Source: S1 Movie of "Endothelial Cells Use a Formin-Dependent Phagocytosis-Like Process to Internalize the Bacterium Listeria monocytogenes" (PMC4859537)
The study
The authors expose cultured primary human umbilical vein endothelial cells (HUVEC) to the bacterium Listeria monocytogenes and study the interaction between bacterium and host cell, using bacterial mutants, siRNA, drugs and microscopy.

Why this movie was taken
It is part of the characterisation of the bacterial strain used for the HUVEC experiments. The bacteria carry a point mutant of the pore-forming toxin listeriolysin O (LLO G486D), reported earlier to be less haemolytic than the normal toxin. The caption does not give the exact strain number. The movie is a single greyscale panel that looks like phase contrast, with no fluorescent channel, colour overlay, clock or scale bar visible in the frames supplied. Bacteria are the small dark rods. A still from this movie in the paper is labelled 5 hours after infection. The movie plays at 100 times real time and has 60 frames; the interval between frames is not stated.

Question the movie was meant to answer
How do bacteria carrying this toxin variant behave in a culture of endothelial cells over time, and where are they relative to the cells?

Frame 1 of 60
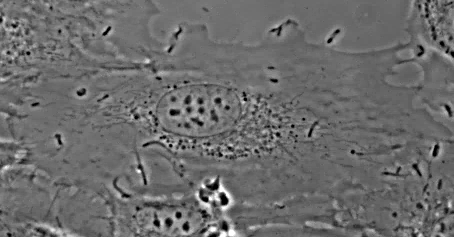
Human umbilical vein endothelial cells line vessels as a thin sheet, and here one spreads very flat around an oval nucleus with many dense nucleoli, beside neighbouring cells. Granules, probably lysosomes and other vesicles, crowd around that nucleus, while fine threads that are likely mitochondria extend into the thin periphery. The smooth nuclear outline and broad, well-attached lamella suggest that this cell is still intact.

In other work, Listeria enters such cells in a vacuole, breaks out using listeriolysin O, and multiplies in the cytosol. Its surface protein ActA then recruits Arp2/3 to build actin tails that push it through the cell and into neighbours. The G486D toxin is less haemolytic, so the movie tests how these bacteria behave and whether they can still reach the cytosol.

Rods are already scattered singly and in pairs across the cell, and a few lie just outside its upper margin. Several paired or angled rods look like recently divided bacteria. One rod beside the nucleus trails a long, curved, dense band resembling an actin tail, and two more such bands lie near the lower border; if they are tails, these bacteria have already escaped their vacuoles. Motion along the bands would support this. For the other rods, phase contrast alone cannot separate bacteria inside the cell from those lying above or below it. The compact bright-haloed clump nearby is probably cell debris.

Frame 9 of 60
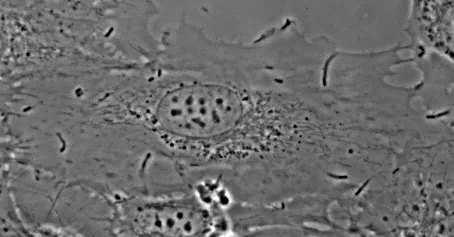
Several bacteria are now clearly driving themselves through the cytoplasm, most likely on ActA-induced actin tails. That makes it likely that the less haemolytic toxin still lets them out of the vacuole. One bacterium heads away from the nucleus toward the cell's lower border, turns there and runs along it, its dense tail bending behind in a J. Another starts just outside the upper margin, gains a tail that points outward, hooks along the edge and then drives into the lamella. Because it builds actin before it is back inside, it was probably held in a protrusion of the cell's own membrane. The plasma membrane probably deflects both.

A short rod left near the first track stays almost still, then gains a trailing band and moves toward the nucleus, as if one-sided actin assembly had just begun. The curved band beside the nucleus fades within a few frames, consistent with filaments depolymerising behind a bacterium; a thin rod lies ahead of it one frame later and may have made it. At the far side of the cell three more tailed rods travel in different directions. Other rods barely move and may be tailless, still in vacuoles or outside. The nucleus and spread lamella remain intact.

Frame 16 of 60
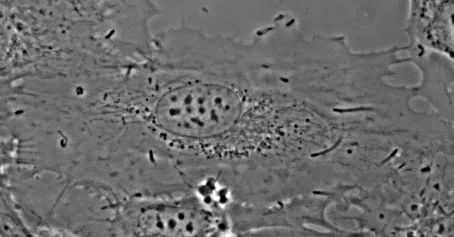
Actin-based propulsion continues, but individual bacteria switch it off as well as on. The bacterium that began moving toward the nucleus in the last interval soon loses its trailing band. It then almost stops, pivoting in place as a bare rod. Probably filament assembly at its pole failed while the old tail depolymerised; why is unclear.

Another bacterium has reached the border with an uninfected-looking neighbour. It comes out of the thread-rich region beside the nucleus, crosses the thin cytoplasm in two frames, and slows abruptly where the two cells meet, its tail still pointing back into the first cell. The plasma membrane is the likely obstacle, and continued actin assembly would push it outward.

Others keep going. The bacterium that turned at the upper margin crosses the lamella, then curves along the edge of the organelle-rich zone with its tail bent along the same arc. Crowded organelles may be guiding it, though tails often curve by themselves. A second bacterium runs steadily inward from the far side on a nearly straight tail, while a third heads outward. These long tracks in opposing directions argue against drift and strengthen the case for cytosolic bacteria. The nucleus and spread lamella still look intact.

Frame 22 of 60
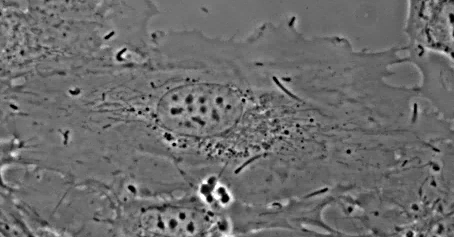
A bacterium is now pushing out of the infected cell toward its neighbour. The one that stopped at their shared border passes it, tail first pointing back to the border, and becomes a short, thick, bright-haloed rod on the neighbour's side, then bends into a hook. This fits a membrane-covered protrusion, driven by actin and indenting the next cell, that stands up or folds when it meets resistance. Whether the neighbour will take it up cannot yet be told.

Elsewhere two tailed bacteria run inward and part at the organelle-rich zone: one follows its lower edge, then swings out toward the lower margin, while the other passes above it and bends toward the upper margin. Organelles may guide them, though tails curve by themselves. A third drives across the lamella at the far side, gradually turning.

Just below the nucleus, a rod gains a longer band and moves up to the perinuclear granules. The band hooks, then fades, and a dark body stays among the granules, suggesting that crowding stalled the bacterium and its actin disassembled. Near the lower border another bacterium becomes stubby and haloed, perhaps tilting. The nucleus remains smooth and the lamella spread.

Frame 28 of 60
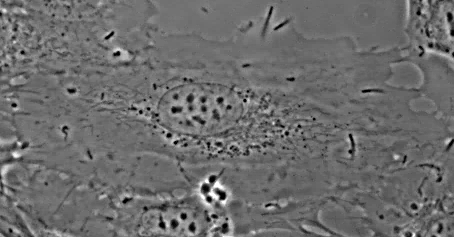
Actin-driven bacteria now deform the cell's edge in two places. The bacterium that bent toward the upper margin runs past it at nearly its earlier pace, trailing a long tail, just as a rounded bulge of lamella there folds back into a small dark patch. A second rod already outside first gains a longer band pointing outward, then foreshortens, as if tipping out of plane, and ends pointing back inward. A protrusion carries host membrane and actin with it, so both can be propelled outside the margin without having entered another cell.

At the border with the other neighbour, the bacterium on the far side stays haloed. Its body and tail form an arch that swings round and briefly shrinks to a compact spot, as a flexible protrusion would.

Inside the cell, the lower-border bacterium curves up into the lamella, and the far-side one swings round to head inward. The bacterium leaving the organelle zone runs to the debris clump, where its tail shortens and fades, probably by depolymerisation after stalling, though the halo hides its body. Near the lower border, the stubby rod curls through an arc, then ends as a short body, so assembly again seems intermittent. The nucleus stays smooth.

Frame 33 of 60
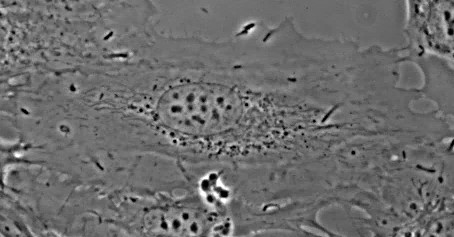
The bacterium that crossed the upper margin is probably in a membrane-covered protrusion. Its body swings sideways around its tail end, shortens and gains a bright halo, as a flexible protrusion lifting or folding would; it comes to lie over the dark patch of folded lamella. The second rod outside the margin creeps back inward, away from the pointed edge where its own protrusion had stood, so a protrusion can fail and return its bacterium.

At the border with the neighbour, the haloed bacterium lengthens again: its body and a trailing dark band reopen from a compact spot into a bent, then straight line. Its actin tail therefore seems to persist, and it remains on the neighbour's side of the border.

Inside the cell, the lower-border and far-side bacteria converge on the tip of the organelle-rich zone. The first curves around and nearly disappears among fine threads as its older tail fades; the second follows on a straight tail.

The stubby rod near the lower border briefly regains a curved band, then loses it, consistent with intermittent actin assembly. Several other rods creep or stay put. The nucleus remains smooth despite this traffic.

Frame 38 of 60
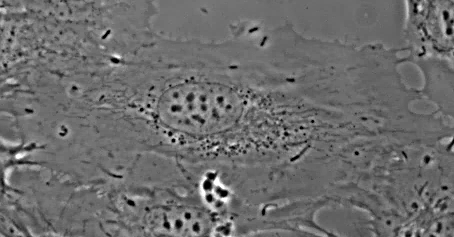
Actin propulsion can carry a bacterium through crowded cytoplasm, so the organelle-rich zone is not a fixed barrier. The far-side bacterium keeps a nearly straight course across the zone's tip, pushes between granules and threads and emerges beyond the lower border with its tail behind it. As it passes, a second bacterium comes out of the same place on a curved tail and heads outward, so the two tails briefly cross in a V. This weakens the idea that crowding alone steers or stalls bacteria.

At the border with the neighbour, the haloed bacterium turns about its own tail and shortens to a compact body. Its band toward the old direction is gone, as if the protrusion around it were collapsing or being reshaped by the receiving cell.

Outside the upper margin, the bacterium becomes a bare rod as its tail fades. The irregular patch beside it is lamella that had folded before it arrived, not a remnant of its tail. Near the lower border at the far side, another tailed bacterium curls tightly and ends as a compact body, perhaps tilted out of plane. Below the nucleus, a slower rod creeps forward and lengthens its curved tail, so starting and stopping coexist. The nucleus remains smooth and the cell spread.

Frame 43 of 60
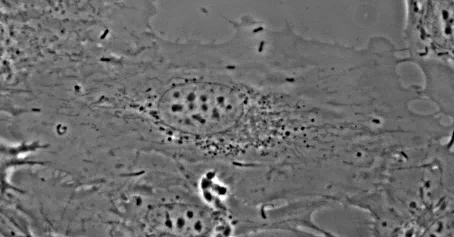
The bacterium at the neighbour's border now appears to come free. Within about two frames it regains a full rod shape, too abruptly for growth, and then moves away from the border into the neighbour while a faint dark band and a bright fold stay behind. That separation is what release from a protrusion would look like; the paper labels its enlarged S4 version of these frames a successful transfer. It need not yet be in the neighbour's cytosol, because a transferred bacterium first sits in a vacuole.

Inside the first cell, actin-driven transport is steady but differs greatly in rate. The bacterium that pushed through the organelle-rich zone runs back along its lower border, covering nearly equal distances each frame behind a straight tail. The slower rod below the nucleus heads toward it at roughly 40% of that speed, also with a tail. ActA density or polarity, tail organisation or local drag probably sets the difference.

The curled bacterium near the far lower border straightens and trails a tail, but then only a faint line remains. At the upper margin the folded patch unrolls into a ruffle and a spike while the lamella spreads around the two bare rods. The nucleus remains smooth.

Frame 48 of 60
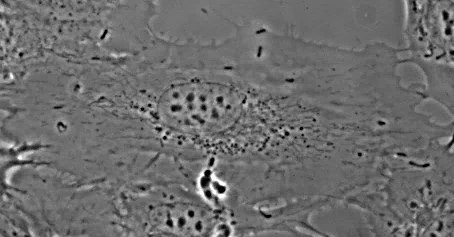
The bacterium released at the border keeps travelling into the neighbouring cell. It moves about 3 µm farther as a bare, slim rod and its bright halo disappears, so it now lies flat, while the leftover band and fold stay at the border. Without a visible tail, it may be carried in a vacuole or drift with the neighbour's cytoplasm; renewed actin motility is not shown.

In the first cell, actin propulsion carries two bacteria into the perinuclear organelles. The faster one turns off the zone's lower border, pushes among the granules toward the nuclear envelope, and cannot be traced there by the end. The slower one turns toward the same region; its body becomes thin and faint near the granules as the old tail fades behind, consistent with filaments disassembling in place. The short rod that appears above the debris clump could be one hidden by its halo. A rod near the opposite end of the cell starts creeping steadily inward with little visible tail.

In the neighbour below, a body beside the nucleus draws into a tight loop that fades, probably a circling bacterium. At the upper margin, the spike thins to a fine fibre, while a bacterium-free bulge folds and disappears, so ordinary ruffling could explain both. The nucleus remains smooth.

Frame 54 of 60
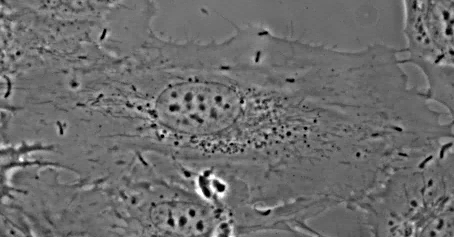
The bacterium released into the upper neighbour moves about 4 µm farther from the shared border, still as a slim rod without a clear tail, and the band left behind fades. This strengthens the reading of transfer, because its body and its old protrusion are now well apart.

Perinuclear organelles can obscure bacteria without trapping them. A thin rod reappears just outside the granules below the nucleus, then rotates and heads away. It takes one long step, then several short ones while a faint tail becomes visible behind it. It is probably one of the two bacteria lost there earlier. The turn and slowing may reflect rebuilding of an asymmetric actin tail.

The rod above the debris clump is drawn toward it, bends, shortens and vanishes into the halo. A dark body then appears on the clump's other side, at the end of a faint line, but their identity cannot be linked. At the far side of the cell a rod creeps outward, while the curled body at the opposite end opens into a Y. Only its stem carries the bacterial fluorescence in the paper's S4 version, so the arms are more likely folded tail or membrane than daughters.

The far lamella spreads into two intercellular gaps, narrowing them, and the nucleus stays smooth.

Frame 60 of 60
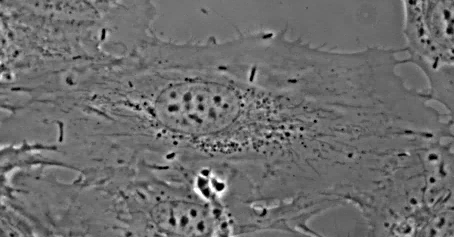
Perinuclear crowding can hold a bacterium for a long time and then let it go. A tailed rod emerges from the granules below the nucleus and heads toward the debris clump; the paper's fluorescent S4 version shows a bacterium among those granules ever since one stalled there near frame 21, so it is probably the same one with its tail rebuilt. It then swings round and ends as a short, haloed body, probably tilted out of plane as its tail fades.

One of the two rods that had been outside the upper margin now restarts as well. Enclosed by lamella, it moves inward at two to three times its earlier creep and gains a short tail, so its failed protrusion returned a bacterium still able to use host actin. The rod that reappeared earlier curves to run parallel to the lower border on a rebuilt tail. Other rods drive outward toward both ends of the cell. The Y-shaped body straightens, its fluorescent end leading a long dark stalk with a bent tip.

The bacterium in the upper neighbour slows. One intercellular gap reopens. The nucleus stays smooth to the end. Many bacteria very probably reach the cytosol and move on actin without visibly destroying the cell. Vacuole escape and a normal-toxin comparison are not shown.

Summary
Listeria with the less haemolytic toxin use host actin to move through a living endothelial cell, and one passes to a neighbour. ActA on the bacterium is known to recruit Arp2/3, and filaments assembling behind it push it forward. No clock or frame interval is given, so times are frame numbers (one still is labelled 5 hours after infection).

At frame 1 rods already lie over the cell, some with probable tails. By frame 9 several travel on dense tails, and one re-enters the cell from outside its upper margin. Through frames 16-28 tracks cross the cytoplasm in different directions, while some bacteria lose their tails and stall. At frames 13-20 one drives up to the border with a neighbour and through it in a probable protrusion, which arches and folds until about frame 38; from frame 40 its body moves roughly 9 µm into the neighbour, leaving its tail behind. In frames 26-33 another crosses the upper margin, folds back and ends as a bare rod at the edge. From frame 33 to 43 one pushes through the organelle-rich zone. Rods emerge from the perinuclear organelles by frames 54 and 60.

The nucleus stays smooth and the cell spread, with active edges, to frame 60.

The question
The movie answers it largely. Many bacteria are very probably in the cytosol: they move on dense tails along independent, curved paths and turn at the cell borders (frames 9-28; tails are plain at frames 22 and 33). The mutant toxin therefore appears compatible with vacuole escape and actin motility, and this cell shows no visible collapse by frame 60. One bacterium appears to spread to the neighbour (frames 15-60); the paper's S4 movie, an enlarged crop of these same frames with fluorescent bacteria, is captioned as a successful transfer.

Phase contrast cannot place the nearly still rods inside, above or below the cell. Vacuole escape is not seen, either in the first cell or in the neighbour, since tails may already exist at frame 1 and the transferred rod shows no clear new tail. The crossings of the upper margin (frames 1-9 and 26-33) end back at the cell or at its edge, so they do not show spread. Without a normal-toxin strain in this movie, it cannot show whether escape or host damage differs.

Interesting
1. Two protrusion outcomes occur side by side. At the shared border a bacterium is released into the neighbour (frames 15-60); at the free margin protrusions fold, and one of their bacteria later restarts inside the cell (frames 55-60). Contact with a receiving cell probably makes the difference, which is a guess from few cases. Membrane markers of different kinds in donor and recipient cells would test it.

2. Bacteria start, stop and restart while sharing one cytoplasm, and two tailed bacteria differed in speed by more than twofold (frames 38-43). The variation is fairly certain, its cause is not. In cell extracts, speed rises with ActA amount and polarity (PMC2699634), and local drag could add to this. Imaging labelled ActA and host actin together while tracking speed would test it. Some rods near the upper margin creep without an obvious tail, two of them in roughly opposite directions between frames 1 and 60; weak actin assembly or cortical flow could move them.

3. Perinuclear organelles may hold bacteria for a while and then release them: one probably stayed among the granules from about frame 21 to 54, while another crossed the zone without stopping (frames 33-38). Steering by organelles or cytoskeleton remains a guess, because tails curve by themselves. Three-dimensional imaging with labelled organelles, before and after dispersing them with nocodazole, would test it, allowing for microtubule loss itself.

